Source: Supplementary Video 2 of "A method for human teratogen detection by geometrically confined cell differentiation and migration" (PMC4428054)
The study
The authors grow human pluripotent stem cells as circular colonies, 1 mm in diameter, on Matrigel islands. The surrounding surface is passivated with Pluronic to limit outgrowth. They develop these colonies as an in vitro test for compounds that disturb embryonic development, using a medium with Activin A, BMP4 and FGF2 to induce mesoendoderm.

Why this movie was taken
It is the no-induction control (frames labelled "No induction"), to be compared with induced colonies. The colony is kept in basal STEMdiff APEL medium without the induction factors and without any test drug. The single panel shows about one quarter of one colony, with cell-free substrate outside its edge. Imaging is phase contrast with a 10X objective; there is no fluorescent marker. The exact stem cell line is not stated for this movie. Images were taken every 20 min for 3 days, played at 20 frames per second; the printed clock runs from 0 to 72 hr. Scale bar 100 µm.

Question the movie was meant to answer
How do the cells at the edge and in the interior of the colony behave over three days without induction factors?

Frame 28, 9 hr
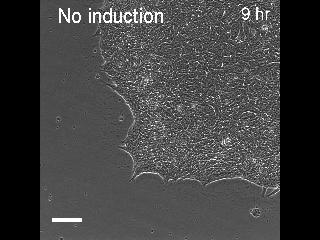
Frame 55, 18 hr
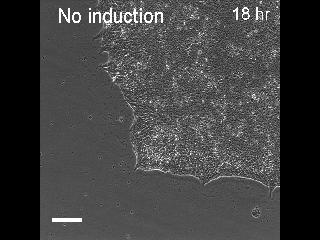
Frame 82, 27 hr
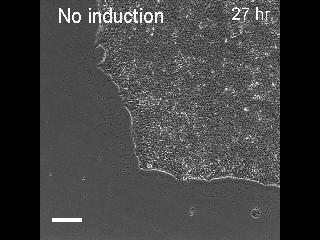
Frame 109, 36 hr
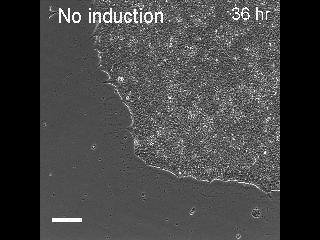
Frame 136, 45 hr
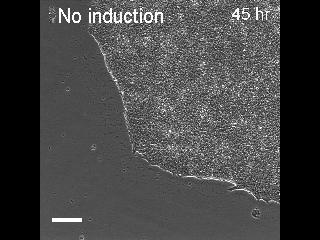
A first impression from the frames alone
Lost anchors regrow at the sites of former anchors, as if the substrate keeps an adhesion memory. Seen: the mid-margin anchor that held from about 6 to 22 hr and was then lost sat at almost the same substrate position as the new point that grew outward at 50-55 hr, within roughly 10-15 µm by eye on the contact sheets. The point that grew at 29-32 hr toward the far end likewise sits almost where the longest lower anchor let go at about 20 hr. Fixed bodies on the substrate make drift an unlikely cause. The notes treat these points as newly built anchors and do not mention that they reoccupy old sites. Inference: the sites may be adhesive hotspots, either patches of Matrigel that survived passivation or matrix and adhesion remnants left under the old load-bearing point. Rim cells would then find them again about 10 to 30 hr later. This would make the outline partly predictable from its own history. The later lower corner does not match an old site as closely, so the effect may not be general, and two matches could be chance.

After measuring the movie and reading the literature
Colony edge regrips some spots it let go
In one uninduced stem cell colony, four of six anchor points that the rim had lost were gripped again about 11 to 42 hours later at nearly the same place on the dish, but most new points formed elsewhere and the test against chance depended on the settings.

The claim needs a proof of local stickiness, which this phase movie cannot give, and a robust test against chance, which it did not pass. Matches within 10 µm exceeded chance in 6 of 12 settings and the mean distance in 3 of 12. None of three induced movies repeated it, though outgrowth soon hides their rims.

What is seen is still clear. In this uninduced colony the rim first pulls back and hangs in arcs between pointed anchors. The anchors let go, the rim smooths, and later the colony pushes outward again. Four of six lost early anchors were regripped at nearly the same place. The mid-margin anchor, with its tip near (203,190), was lost at frames 73-77. A new spike reached (203,191-193) at frames 160-162, and went about 7 pixels further at frame 168. The far-end anchor at (269,200) let go at about frame 60 and was rebuilt at (268,196-199) by frames 96-98. Two left-margin points, at (118,148) and (105,82), came back after about 42 and 19 h; these were picked out after an automatic search. A fixed body moved by one pixel at most, so drift is excluded. Two other lost anchors were not reused, and 14 of 17 new points lay more than 10 µm from any old site. The early outline also correlates with the rim in its smooth phase, so some of the likeness is lasting shape.

If the matches are not chance, fixed uneven stickiness of the dish is the simplest cause. At the mid-margin site a faint curved mark is uncovered as the rim first withdraws, at about frames 7-10, before the anchor forms, and it persists until covered at about frame 175. The first anchor's visible tip stops 10-20 µm short of it and the second reaches it. So there the mark was not written by the lost anchor. Whether it is sticky, and whether it is Matrigel, a scratch or cell residue, is untested. No mark was tied to the other three sites, so a remnant left by the anchor is not excluded there.

The paper calls edge migration negligible here, and its Fig. S5 shows the arcs without comment. Footprint memory in MDCK cells is the nearest known result, beside respreading along retraction fibres and stable cornerstone adhesions in hPSC colonies. What is left is a description from one colony. Many uninduced colonies with labelled Matrigel would decide it.

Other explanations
(1) Chance plus limited rim geometry: the rim returns over the same ground, late points are frequent, and outline shape persists. For: 6 of 12 settings not significant on the count and 9 of 12 on the mean; most new points lie elsewhere; the smooth-phase rim already correlates with the early rim; 0 of 3 other movies. Against: four tip matches within about 1-3.5 px, at A and B by isolated spikes. About 35%.

(2) True memory written by the anchor: residue or matrix left where the loaded point let go. For: footprints and retraction-fibre memory are known, and B, C and D show no earlier mark. Against: at A the mark predates the anchor. Not tested. About 10%.

(3) A particular cell or cable segment forms the point each time. For: cells cannot be tracked here. Against: the rim moved away and came back while the dish position recurred. About 3%.

(4) Drift, codec or segmentation artefact. Against: drift of 1 px or less, almost no identical blocks between frames, tips seen in raw frames. Under 2% for the reoccupation; the look of the mark may be altered by compression.

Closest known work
Nearest: PMC8257581 (opened). MDCK cells on fibronectin patterns leave long-lived footprints with fibronectin and laminin and are drawn back to visited ground. Same: visited ground guides later edge behaviour over hours. Differs: migrating cells over whole tracks, with the footprint shown by staining and conditioned substrates. Left as new here: only the description that single anchor points of a stem cell colony rim can recur at their old place hours after being lost, in one colony and without a shown cause.

PMC7614879 (opened): daughter cells respread along retraction fibres into the mother's footprint. Differs: fibres persist through mitosis.

PMC6802214 (opened): hPSC colonies have an actin fence with very stable cornerstone adhesions, a likely identity for these anchors (inference). Differs: recorded for about 105 min, no loss and reoccupation in the passages read.

PMC4585749 (abstract only): hESC colony edges have stronger traction; no site re-use in the abstract.

PMC9786993 (abstract only): retraction fibres and migrasomes are left behind by moving cells.

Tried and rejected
First segmentation used the black border as background and failed. The second merged the rim with the fixed body and static marks. Both were replaced.

Angular-only episode test: 21-23 births, mean 3.2-3.5 degrees against null 5.0-5.3, p=0.03; not relied on because it ignores radial distance.

Results against the reading: mean distance p=0.056 and not significant in 9 of 12 settings; count not significant in 6 of 12; 0 of 3 other movies; persistent outline shape through the smooth phase. Low-threshold runs (350), which include some of the best p values, had mean distances of about 30 px, matching null, and may include segmentation errors.

Codec ghosting as the source of the mark was judged unlikely. Not run: a test of anchors against substrate marks in general.

